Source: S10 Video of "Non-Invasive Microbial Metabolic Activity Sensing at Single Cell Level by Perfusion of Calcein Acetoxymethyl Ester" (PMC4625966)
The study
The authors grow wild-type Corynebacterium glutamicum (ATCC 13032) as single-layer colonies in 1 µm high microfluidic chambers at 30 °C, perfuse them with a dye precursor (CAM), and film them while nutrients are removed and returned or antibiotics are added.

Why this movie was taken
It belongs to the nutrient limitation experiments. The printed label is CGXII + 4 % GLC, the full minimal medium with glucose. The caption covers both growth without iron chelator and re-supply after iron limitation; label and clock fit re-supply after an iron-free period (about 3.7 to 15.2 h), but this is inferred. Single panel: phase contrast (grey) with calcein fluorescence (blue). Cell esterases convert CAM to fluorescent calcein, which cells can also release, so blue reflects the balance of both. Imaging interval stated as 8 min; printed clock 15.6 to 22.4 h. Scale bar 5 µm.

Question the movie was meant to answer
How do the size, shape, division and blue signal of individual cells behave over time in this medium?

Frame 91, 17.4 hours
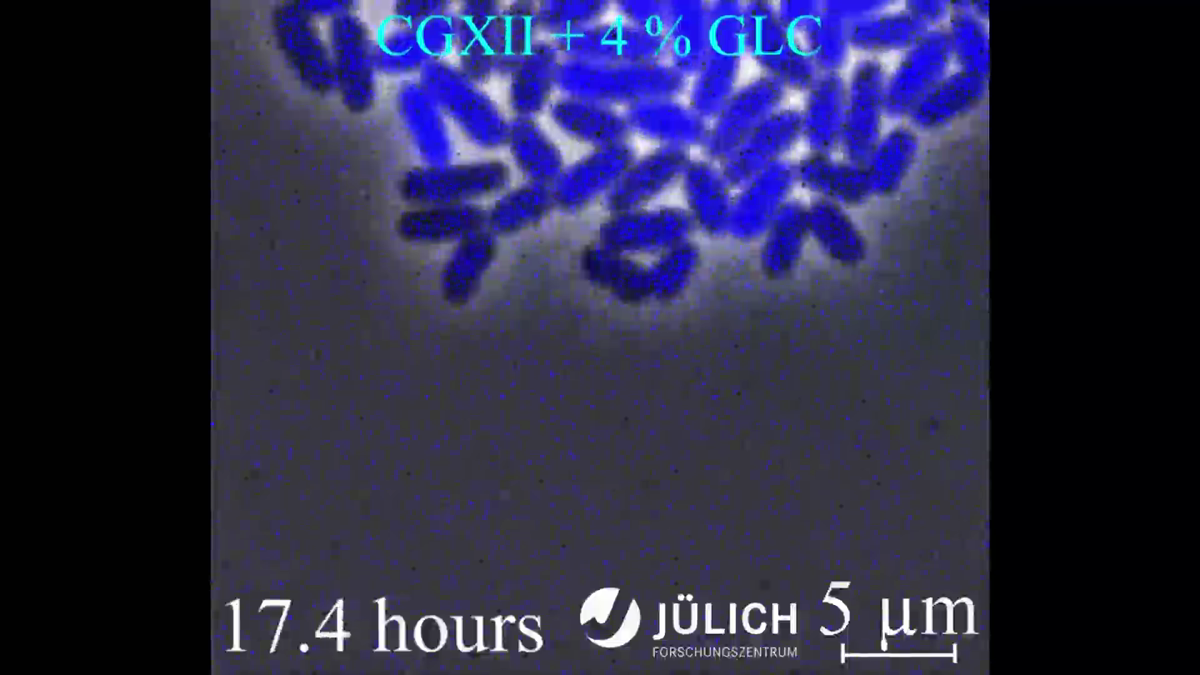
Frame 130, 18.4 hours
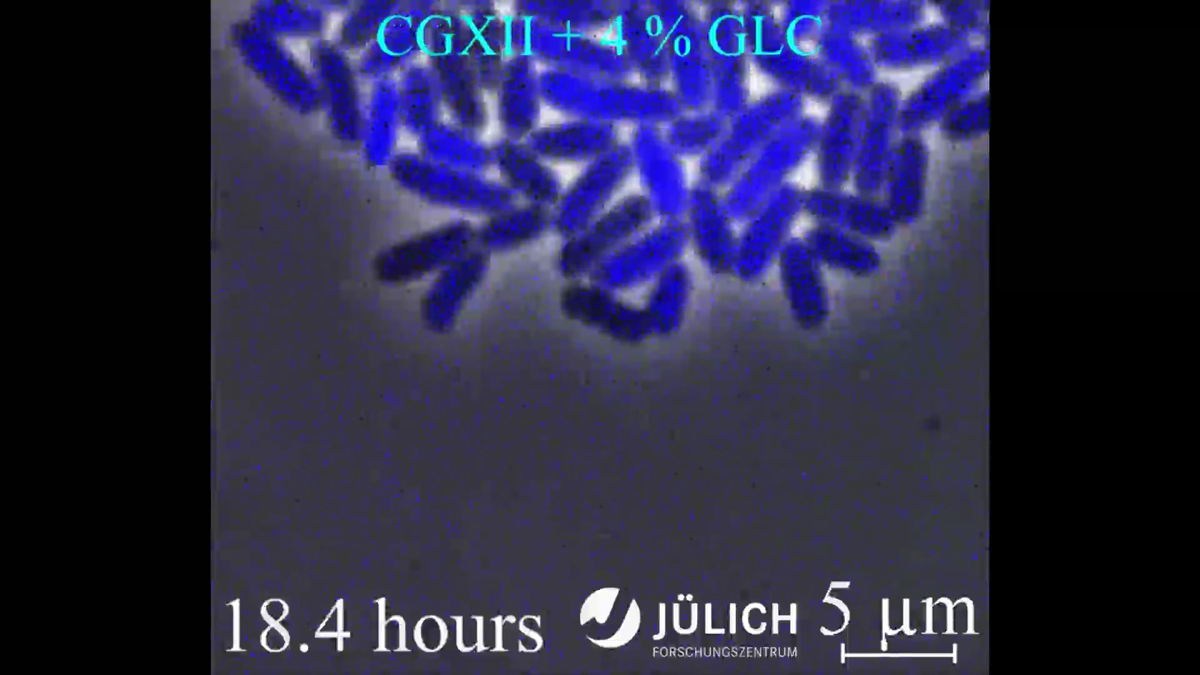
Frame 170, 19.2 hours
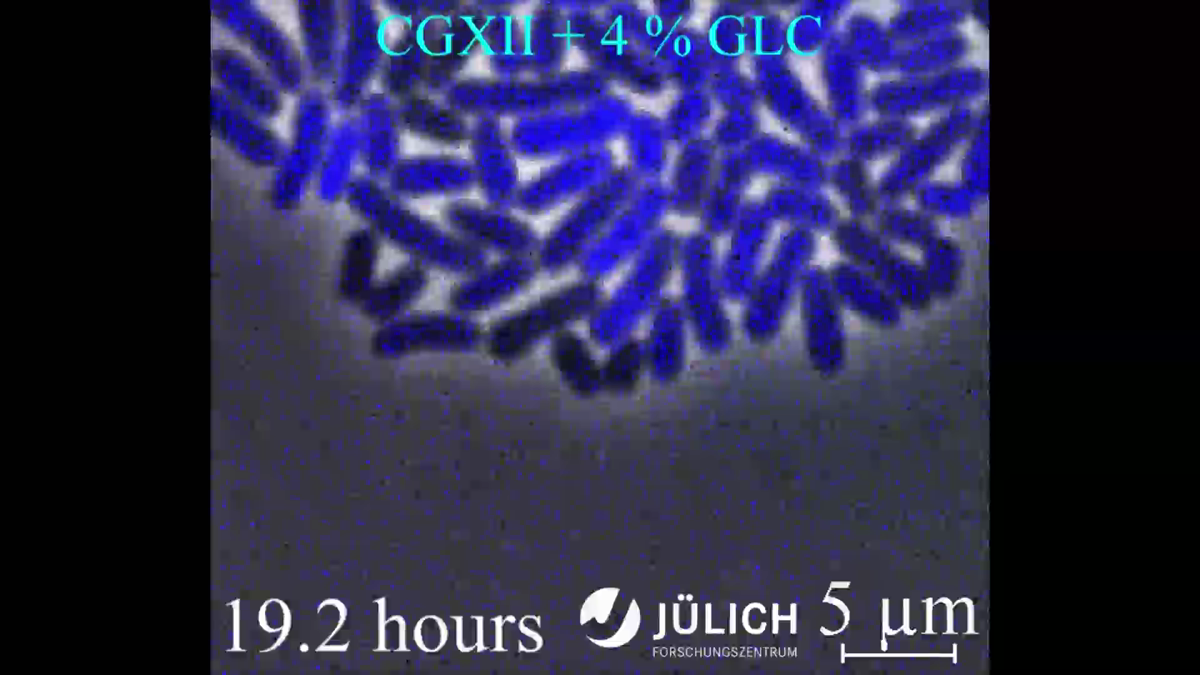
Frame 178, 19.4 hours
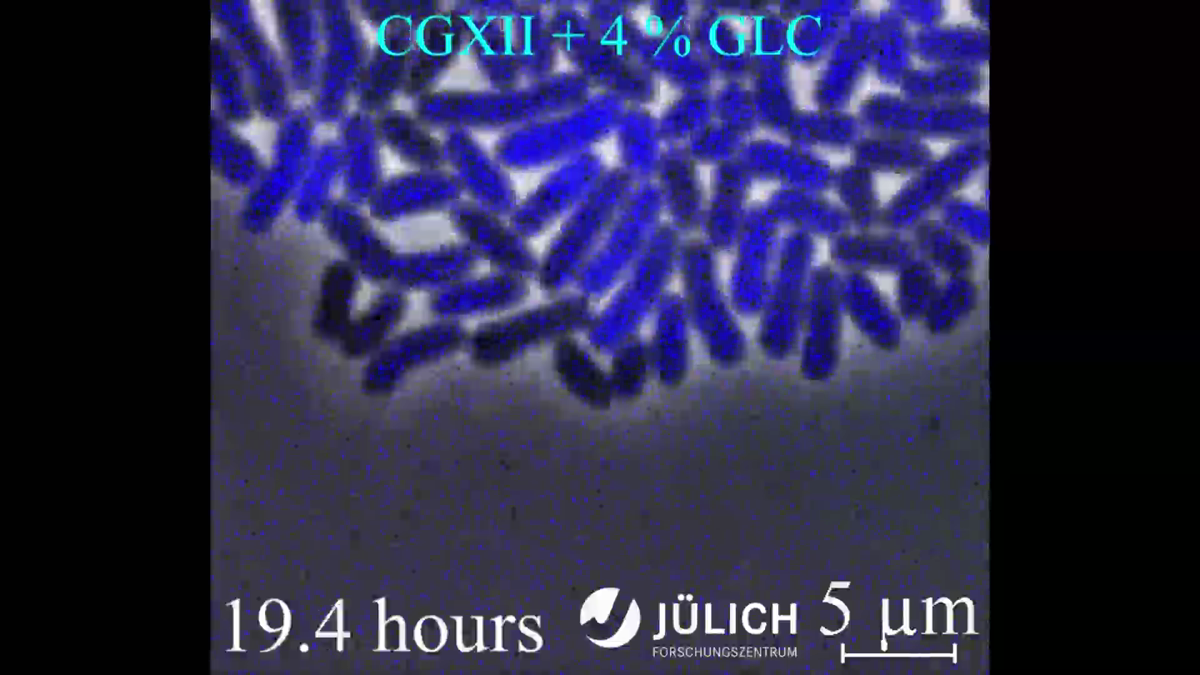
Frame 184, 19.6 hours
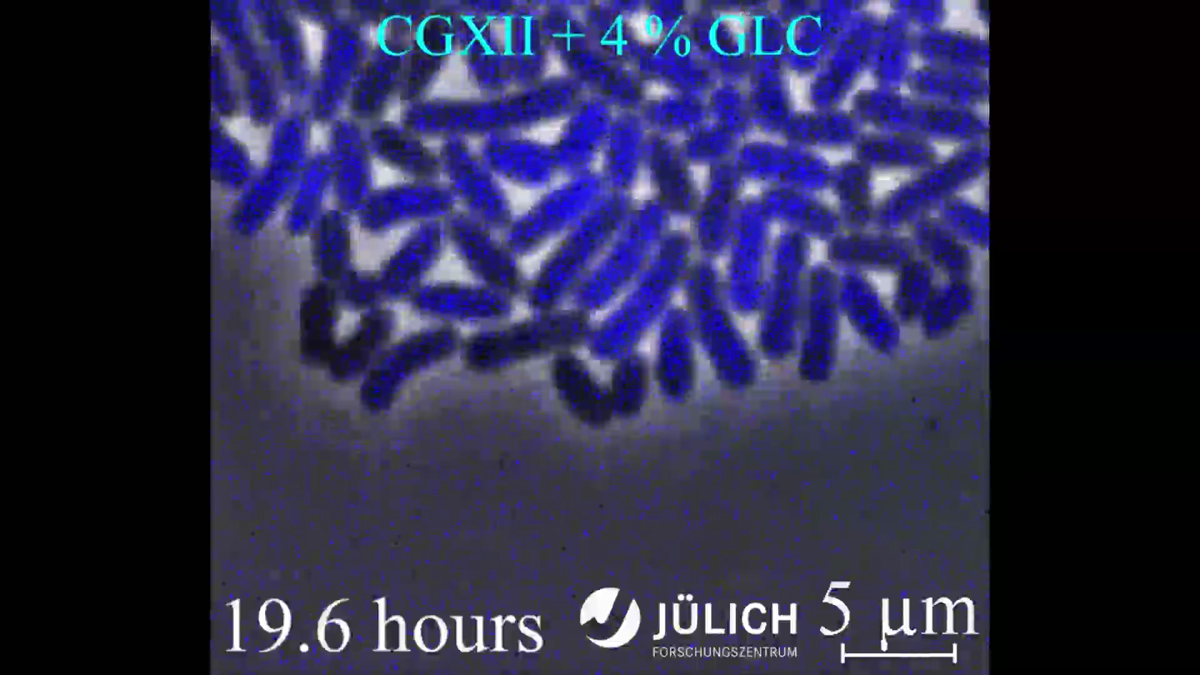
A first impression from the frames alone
Abrupt, unsynchronised loss of calcein in single cells, including divergence of sisters. Seen: one bright flank cell darkens within about 20 minutes near 18.0 to 18.2 h while a bright cell beside it stays bright; a rod behind the central edge darkens mostly by 18.8 h; the two central sisters, equally bright at division, are clearly unequal by 18.0 to 18.4 h. The losses exceed what growth could dilute. Neighbours share the medium, so the timing is set inside cells. Inference: a threshold-like switch in export or esterase activity, or a brief leak. The background describes a balance of conversion and release but does not predict step-like timing.

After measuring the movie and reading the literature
Bacteria lose dye unevenly, once sharply at division
As iron-starved bacteria resume growth they lose a fluorescent dye at different times; of three cases said to switch off suddenly, one was a real sharp drop in one daughter of a splitting cell and the other two were gradual.

Corynebacterium glutamicum recovering from iron starvation loses its calcein over hours: the field median falls from 201 near 16 h to about 100 near 19 h, as Fig 7C plots for colonies. The first reader proposed abrupt, unsynchronised losses set by an internal switch. First, what could not be tested: raw unclipped fluorescence, lineage-aligned automatic tracking and CAM washout are unavailable, so mechanism stays open.

Of the three named examples, one is abrupt. The flank cell goes 197, 157, 118 in successive images, while the field median is steady (127.5, 124, 124) and the background does not jump. But it is the upper half of a rod that V-snaps between frames 117 and 118, the interval in which the loss begins. It later climbs to about 140-160, so lysis is unlikely. Its sister (211, 208, 195) and bright neighbour (210, 205, 195) stay bright, although both were over 60% near the display ceiling, which could hide part of a fall.

The rod behind the central edge halves over about 1.2 h and prefers an exponential to a step. The central sisters diverge from the time their V forms at 16.6 h (ratio 0.79, then 0.69), not at 18.0-18.4 h, where it is already about 0.4; the darker one slides over more than an hour.

I then measured five sister pairs. Two show a one-sided fall close to separation: the flank pair and pair H (94 to 62 against 95 to 89, below the ceiling). The central pair begins to diverge at its V but slowly. Pair G falls only after its V, in traces that swing by 30 units anyway. Pair K shows none, and is dim. This is 2 of 5, from hand-placed regions.

In S8, one of three followed cells, undivided, flared from 61 to 162 and emptied with a 22-min half-life against the field's 52. It shows that import/export balance can fluctuate without division, which speaks against division being the only trigger; but it is a pulse, not a step. No step-like loss was reproduced in another movie.

The source paper already says daughters are dimmer than mothers and siblings unequal, plots jagged individual decays in Fig 8A and abrupt loss on lysis in Fig 8B. It does not describe a living daughter dropping while its sister holds; searches found no such report, from abstract openings only.

Conclusion: asynchrony and sister inequality are real and largely ordinary here; a general switch is not supported. The one sharp event is probably division-linked, by an untested cause.

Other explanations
1. Smooth cell-specific decay, made to look switched by the display ceiling and low contrast: best for the rod (about 75%) and for central sister A; does not fit the flank daughter, which was mostly below the ceiling.
2. Stochastic export or esterase switch unrelated to division: for it, the S8 flare and faster decay in an undivided cell; against it, the rod and sister traces reject a step. About 10% in general, perhaps 20% for the flank daughter, where coincidence with division is one event.
3. Clipping hides an equal fall in the sister and neighbour: possible for the flank pair (62-68% near ceiling); cannot explain pair H (62-95 units). About 15%.
4. ROI shift or glow from neighbours, changed by the snap: for it, swings of 30 units elsewhere; against it, the daughter dims while still beside the bright neighbour. About 15%.
5. Lysis, which the paper plots as sudden loss: the flank daughter rebounds and A later divides. Under 5%.
6. Focus, exposure or bleaching: field and background do not jump; the paper gives bleaching below 0.2% per image. Under 5%.
7. Growth dilution alone: at about 0.4/h would give about 10% in 16 min. Under 3%. I withdraw my earlier comparison with the paper's efflux constant, since display units have a different offset and Fig 5B shows a much faster first drop than its mean constant suggests.

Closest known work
Nearest opened: PMC4625966 (the source, the only paper opened). Same: daughters dimmer than mothers, unequal siblings, asynchronous decays, sudden loss on lysis. Left as new: only that, in 2 of 5 measured pairs, the fall near separation was one-sided in a cell that did not visibly lyse. Not opened, abstract openings only: PMC5007472 (C. glutamicum single-cell propidium iodide perfusion), PMC6181935 (efflux-pump expression is heterogeneous across populations), PMC9678360 (asymmetric growth and division in related mycobacteria). Four searches returned no opening on one-sided calcein loss at division.

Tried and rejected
Step model for the rod and central sister A (rejected). Shared focus or exposure jump at 18.0-18.3 h (rejected). Lysis (daughter rebounds, A divides). Pair G as a drop at separation: rejected, its V is visible before the fall and its traces swing 30 units without an event. Pair K: no asymmetry, but too dim (33-58 units) to count. S8 cell N: falls with the field. S8 cell R: ROI slid off the cell. Step fits slightly preferred for cell C and the lower flank daughter, with residuals of 10 units, inside the observed swings. Comparison with the published efflux constant: withdrawn. Automatic segmentation not attempted.

